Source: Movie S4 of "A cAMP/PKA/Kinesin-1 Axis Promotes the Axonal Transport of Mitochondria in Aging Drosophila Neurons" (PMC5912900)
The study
The authors use the translucent wing of living adult Drosophila to film axonal transport in sensory neurons, and study how the cAMP/PKA pathway and the motor kinesin-1 relate to mitochondrial transport in young and aged flies.

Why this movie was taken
It compares aged flies, 30 days after eclosion, with and without an additional genomic copy of the gene for kinesin-1 heavy chain (Khc). Top panel: control (dpr-Gal4, UAS-mito::GFP). Bottom panel: the same plus P[Khc+], a Khc genomic construct used to raise Khc protein levels. The greyscale signal is GFP targeted to the mitochondrial matrix, expressed in dpr+ (chemosensory) neurons; the region filmed is a tract of bundled axons from several neurons. The cell body is to the left (retrograde direction) and the thorax to the right (anterograde direction). Spinning disk microscopy, 0.5 frames per second (one every 2 s), 180 s of real time in total. Width 45 µm. The display movie was denoised.

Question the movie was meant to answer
How do mitochondria behave in the axons of aged flies with the additional Khc copy compared with control, in number, movement and direction?

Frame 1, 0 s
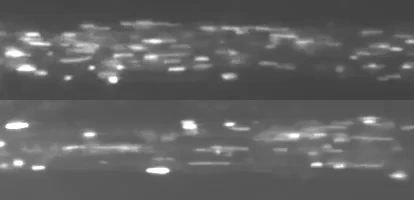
Sensory neurons in the fly wing send their axons in a shared bundle toward the thorax, and each axon must distribute mitochondria along its length to supply ATP and buffer calcium far from the cell body. In axons generally, microtubules point their plus ends away from the soma. Kinesin-1, whose motor subunit is Khc, therefore hauls mitochondria anterograde, here toward the thorax, through the Milton/Miro adaptors, while dynein carries them back. Most axonal mitochondria are normally parked at any moment, and in these wing neurons the moving fraction is known to fall with age. The experiment asks whether an extra genomic Khc copy gives 30-day-old axons more movement, and in which direction.

At the outset, matrix-targeted GFP shows both bundles well stocked with separate mitochondria lying along the axon axis, from compact bodies about 1 µm long to threads of several µm, some of which may be neighbours overlapping in the bundle. The control tract looks more crowded than the Khc tract, but bundling and focal depth could explain that. The brightest Khc-tract organelles may be large or clustered. A single frame cannot separate moving from stationary mitochondria, so the motors' activity is still unknown.

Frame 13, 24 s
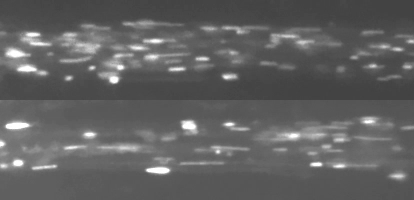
Most mitochondria in both bundles stay parked, as expected if anchoring or inactive motors hold the bulk of them, while a few are carried along by motors. In the control, a thread along one edge of the tract slides toward the thorax, creeping at first, then covering about 2 µm in the last 8 s and opening a gap behind it. Kinesin-1 probably drives this, so old control axons retain some anterograde transport.

In the Khc tract, a small, faint mitochondrion runs anterograde throughout, about 6.5 µm in 24 s (roughly 0.27 µm/s), slipping past stationary neighbours without stopping. A long thread instead shifts slightly under 1 µm retrograde by 4 s and stops, consistent with a brief dynein pull. Near the soma side, a compact mitochondrion nearly doubles in length toward the thorax by 4 s and dims, its rear almost fixed, then halts. Kinesin may be stretching a tethered organelle, or two overlapping ones may be sliding apart. These few events cannot yet establish a Khc effect.

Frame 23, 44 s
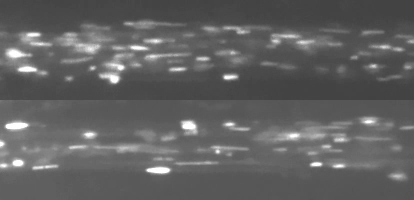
Kinesin-1 probably keeps several mitochondria moving toward the thorax, more of them in the Khc tract. In the control, the thread at the tract edge covers about 3 µm. It creeps at roughly 0.1 µm/s until 40 s, then runs at about 0.4 µm/s, which suggests intermittent drag, tethering or opposing dynein rather than a lack of motor capacity.

In the Khc tract, the faint runner reaches the soma end of a long thread at 28 s and travels along it as a brighter spot, near its thorax end by 44 s. It has gone about 5 µm, probably in a neighbouring axon or on a parallel microtubule. The thread itself slips about 0.7 µm retrograde by 40 s, then starts back. The front of a long, blurred mitochondrion advances about 3 µm (roughly 0.15 µm/s). Its trailing side advances too at first, so it is probably carried rather than stretched.

Two small bodies come away from parked mitochondria on their thorax side, one from the large organelle near the soma-facing edge and one from a short thread; fission or unmasking are both possible.

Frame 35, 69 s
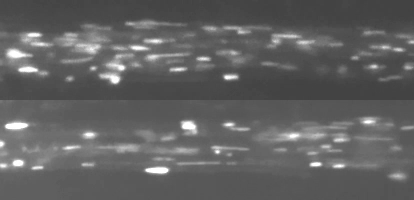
Motors move more mitochondria in the Khc tract over this interval, mostly toward the thorax. Near the soma side, the lengthened mitochondrion separates by 55 s: its rear part stays put while the front part travels about 4 µm, fastest in the last 4 s (near 0.4 µm/s). Kinesin-1 either divided a tethered organelle or freed an overlapping neighbour.

The faint runner that had been passing along the thread comes out at its thorax end and is clear of it by 65 s, so the thread shed nothing. The body that left the short thread gains about 3 µm, and a blurred elongated mitochondrion farther along advances over 3 µm. Against this flow, a thread slides at least 1.5 µm retrograde at 49-55 s, probably by dynein, and overlaps the long mitochondrion's advancing front, so their signals merge.

In the control, the edge thread does not stop at the parked mitochondrion it meets near 50 s. It passes alongside and its front reaches the thorax edge of the field by about 65 s, at some 0.4 µm/s. A faint body at the tract margin, still until about 40 s, follows it about 3 µm.

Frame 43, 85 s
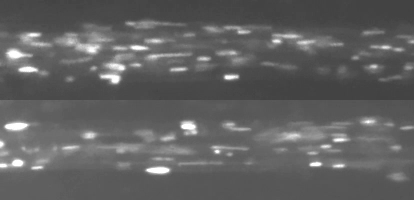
Kinesin-1 probably continues to drive the clearest movements, in the Khc tract. The mitochondrion that separated near the soma side travels about 4 µm further toward the thorax (about 0.25 µm/s), slowing briefly around 75-77 s without reversing. Its partner remains parked, so the two organelles are now clearly independent. It dims as it goes, probably from leaving focus, since stationary neighbours also fade.

The faint runner beyond the long thread advances about 2 µm, mostly after 77 s; its uneven pace suggests weak or intermittent motor engagement, or local drag. The small body from the short thread gains another 1.4 µm or so, and the blurred elongated mitochondrion about 3.5 µm before it merges with parked neighbours.

In the control, the edge thread leaves the field toward the thorax by about 77 s, its faint follower draws level with the parked mitochondrion, and a dim, out-of-focus body in mid-tract creeps anterograde at about 0.13 µm/s. The anterograde traffic therefore looks heavier in the Khc tract without being absent from the control. Most mitochondria stay put in both, so any extra motor does not mobilise the whole population.

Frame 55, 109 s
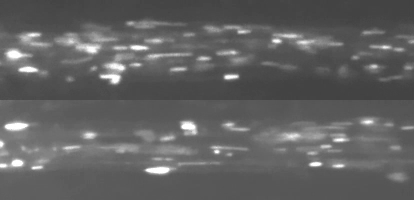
Motors, probably kinesin-1, keep three small mitochondria moving toward the thorax in the Khc tract while their neighbours stay parked. The soma-side traveller advances about 2 µm by 93 s at a steady 0.2 µm/s or so, and by 97 s its signal merges with that of the large stationary mitochondrion. By about 107 s a faint tip projects from that organelle's thorax end. Its timing fits the traveller passing alongside at little-changed speed and starting to emerge, perhaps in a neighbouring axon of the bundle, though matrix GFP cannot exclude fusion.

The faint runner goes about 3.7 µm further by 101 s, again unevenly, then dims but can still be followed some way on, so it is leaving focus rather than disappearing. The body that left the short thread gains nearly 2 µm by 101 s before merging with other signal.

The control shows no bright run, but a dim body in mid-tract keeps creeping toward the thorax at about 0.13 µm/s. The contrast in anterograde movement persists, but it rests on few organelles, and no sustained retrograde run appears in either tract.

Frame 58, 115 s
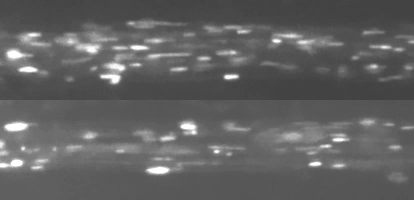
Neither bundle shows a strong motor-driven run in these 6 s, so nearly all mitochondria remain parked in both genotypes. In the Khc tract, several mitochondria sharpen at 115 s while others, including the long thread beyond the large mitochondrion, blur in place. This simultaneous change across the bundle is best explained by a small focal shift, not by matrix changes, fission or fusion.

The faint tip at the thorax end of the large mitochondrion extends about 0.4 µm until 113 s and then stops. The traveller thus seems to have passed most of the larger organelle at close to its earlier pace and to be pausing as it emerges, through lost kinesin engagement, anchoring or crowding, although fusion remains possible. The faint runner farther along probably still creeps toward the thorax, too blurred to time well.

The control holds nearly still. So even with the extra Khc copy, anterograde transport in this tract is intermittent, and so short a quiet interval does not test the difference between genotypes.

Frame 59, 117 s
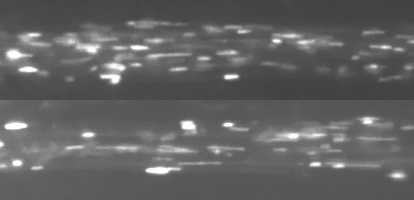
The motors carry no mitochondrion measurably in either bundle during these 2 s. In the Khc tract, threads about 4-5 µm long reappear at once along the thorax half while neighbouring mitochondria blur without changing position. To arrive by transport they would need more than 2 µm/s, several times the 0.2-0.4 µm/s runs seen here; in young wing axons mitochondria reach up to 1 µm/s [PMC4732301]. A focal shift therefore explains the change.

These threads lie where they lay in the opening seconds, before they slowly blurred, so the plane has probably returned close to its starting depth. They are parked organelles that were there throughout, not new arrivals or newly fused mitochondria, and mitochondrial counts taken from any single moment would be unreliable.

The tip on the thorax side of the large mitochondrion is now clearer, about 1.5 µm long, but its end has not advanced. That fits a traveller paused alongside, with fusion still possible. Control mitochondria hold still.

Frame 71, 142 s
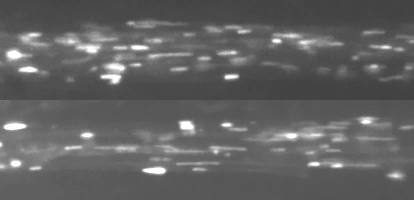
Kinesin-1 probably re-engages in the Khc tract and carries off the mitochondrion that had been held beside the large one. The tip stays put until 121 s, is a separate body about 1.3 µm long by 125 s, then speeds up from roughly 0.1 to 0.25 µm/s. It covers nearly 3 µm toward the thorax before almost stopping after 138 s. The large organelle keeps its place and length, which favours the earlier traveller pausing alongside and leaving over lasting fusion. A brief fusion, or a fragment split from the large organelle, remains possible.

Farther along, the lower of two overlapping threads slides about 1 µm anterograde in the last 4 s, front and rear together, so it is carried rather than stretched. It lies where the thread that slid retrograde at 49-55 s came to rest, so the same organelle may now be returning. A faint thread in the thorax half instead lengthens slightly under 1 µm toward the soma, perhaps through dynein or refocusing.

Bright control mitochondria stay parked, and only a tiny faint body creeps toward the thorax at about 0.1 µm/s, so motion remains greater in the Khc tract, though still in short bouts.

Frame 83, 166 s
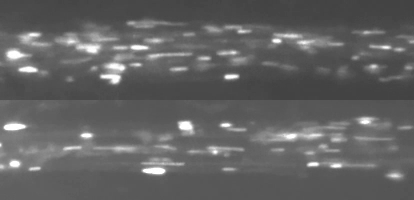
Both motor directions are now at work in the Khc tract. The thread beside the large mitochondrion makes the clearest retrograde run so far in this tract: it slips about 0.9 µm toward the soma by 148 s, drifts back roughly 0.5 µm by 154 s, pauses, then runs more than 3 µm in the last 8 s, reaching about 0.5 µm/s. Its length holds near 4.7 µm, so it is carried whole. The reversals suggest that kinesin-1 and dynein alternate on one organelle, with dynein prevailing.

The small traveller resumes its anterograde course, covering about 3 µm at a slow 0.13 µm/s. The lower of the overlapping threads advances about 2.5 µm before its rear halts by 158 s. The small body that earlier left the large organelle near the soma, parked since about 75 s, sets off again from 142 s and gains about 3.7 µm.

In the control, a mitochondrion enters from the thorax side at about 150 s and runs some 5 µm toward the soma, up to 0.7 µm/s. It passes alongside a parked one and pauses from 164 s with its front showing on that organelle's soma side. Extra Khc thus does not suppress retrograde transport here.

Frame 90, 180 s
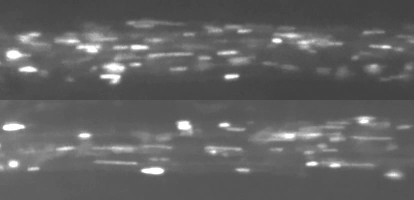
Dynein probably drives the strongest movements now, in both genotypes. In the control, the mitochondrion that came in from the thorax side, about 2 µm long, resumes after its pause beside the parked organelle. It is clear by 170 s and covers nearly 8 µm toward the soma by 180 s, averaging about 0.65 µm/s with a burst near 1 µm/s and a brief slowdown near 175 s. This is the fastest run of the movie, so old control axons can still transport rapidly; the parked organelle is left unchanged, so the two were neighbours rather than products of fission.

In the Khc tract, the retrograde thread runs another 5 µm at an uneven 0.2-0.6 µm/s, length unchanged and with no further reversal. The small traveller advances about 1.5 µm, the small body near the soma gains about 2 µm more, and the lower overlapping thread resumes its anterograde slide.

Over 180 s, more mitochondria moved in the Khc tract, in both directions and mostly in halting bouts, while most stayed parked. That fits extra kinesin-1 raising mobility, but one tract each cannot establish it.

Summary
Matrix-GFP shows mitochondria along bundled wing sensory axons, where kinesin-1 is expected to haul them toward the thorax and dynein toward the soma. In both 30-day-old tracts most stay parked throughout, so anchoring or motor inactivity dominates.

In the control, a thread crept and then ran anterograde, passed a parked mitochondrion at about 50-65 s and left the field by about 77 s. A faint body followed it, and two other faint ones crept at about 0.1 µm/s. From about 150 s a mitochondrion entered from the thorax side, paused beside the same parked organelle, then ran nearly 8 µm retrograde at about 0.65 µm/s.

In the Khc tract, several mitochondria moved anterograde in halting bouts. A faint runner covered about 23 µm in 130 s, passing along a long thread on its way. One near the soma separated from its partner by 55 s, reached a large parked mitochondrion at about 97 s, paused at its far end at about 113-121 s and probably then moved on to the end, about 20 µm in all. Two small bodies left parked mitochondria and travelled 8-9 µm. One thread slid retrograde at 49-55 s; the same thread or its neighbour slid anterograde from 138 s. A 4.7 µm thread reversed briefly, then ran about 8 µm retrograde between 158 and 180 s.

Apparent losses and reappearances around 115-117 s reflect focus, not transport.

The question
Partly answered. About eight Khc-tract mitochondria moved, against about five in the control, three of them faint, so mobility looks higher with extra Khc, but the contrast is modest. Most movements were anterograde in both tracts. The longest retrograde runs, of similar length, came late in both (compare 142 and 180 s). Speed did not clearly rise: the fastest run was in the control (168-180 s).

Mitochondrial number is not resolved. The Khc tract looks sparser at 0 s, but bundle size and depth differ, and its focus drifted until about 115 s before returning near the starting plane. One tract per genotype cannot establish the effect or its size, and without young axons the movie cannot show rescue of ageing.

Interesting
1. *Motor engagement may limit old axons more than motor speed.* Few control mitochondria moved, yet one made the fastest run. Earlier work in wing neurons found that ageing mainly lowers the likelihood of starting a run, while speeds hold between 2 and 30 days [PMC4732301]. Moderately sure, though this movie offers few organelles. Test: compare run frequency, pause duration and speed across many flies, ages and Khc doses, and manipulate Miro or syntaphilin-like anchoring.

2. *Extra Khc may also permit retrograde transport.* The long thread drifted back anterograde at 148-154 s before its retrograde run, suggesting opposing motors share one cargo. Such switches are rare in young wing axons [PMC4732301]. The reversal is reasonably sure, its dependence on Khc is not. Test: track reversals while lowering dynein or Khc acutely.

3. *Passing and pausing beside parked mitochondria.* Travellers in both genotypes merged with parked organelles and came out the other side, some after a pause (113-121 s in the Khc tract, 164-168 s in the control). That favours neighbours overlapping in the bundle over fission or fusion, and makes apparent budding doubtful. The pauses could be crowding, docking or transient fusion. Moderate confidence for passing, low for the cause of the pauses. Test: single-axon labelling, photoactivatable matrix GFP, and Drp1 or Marf knockdown.

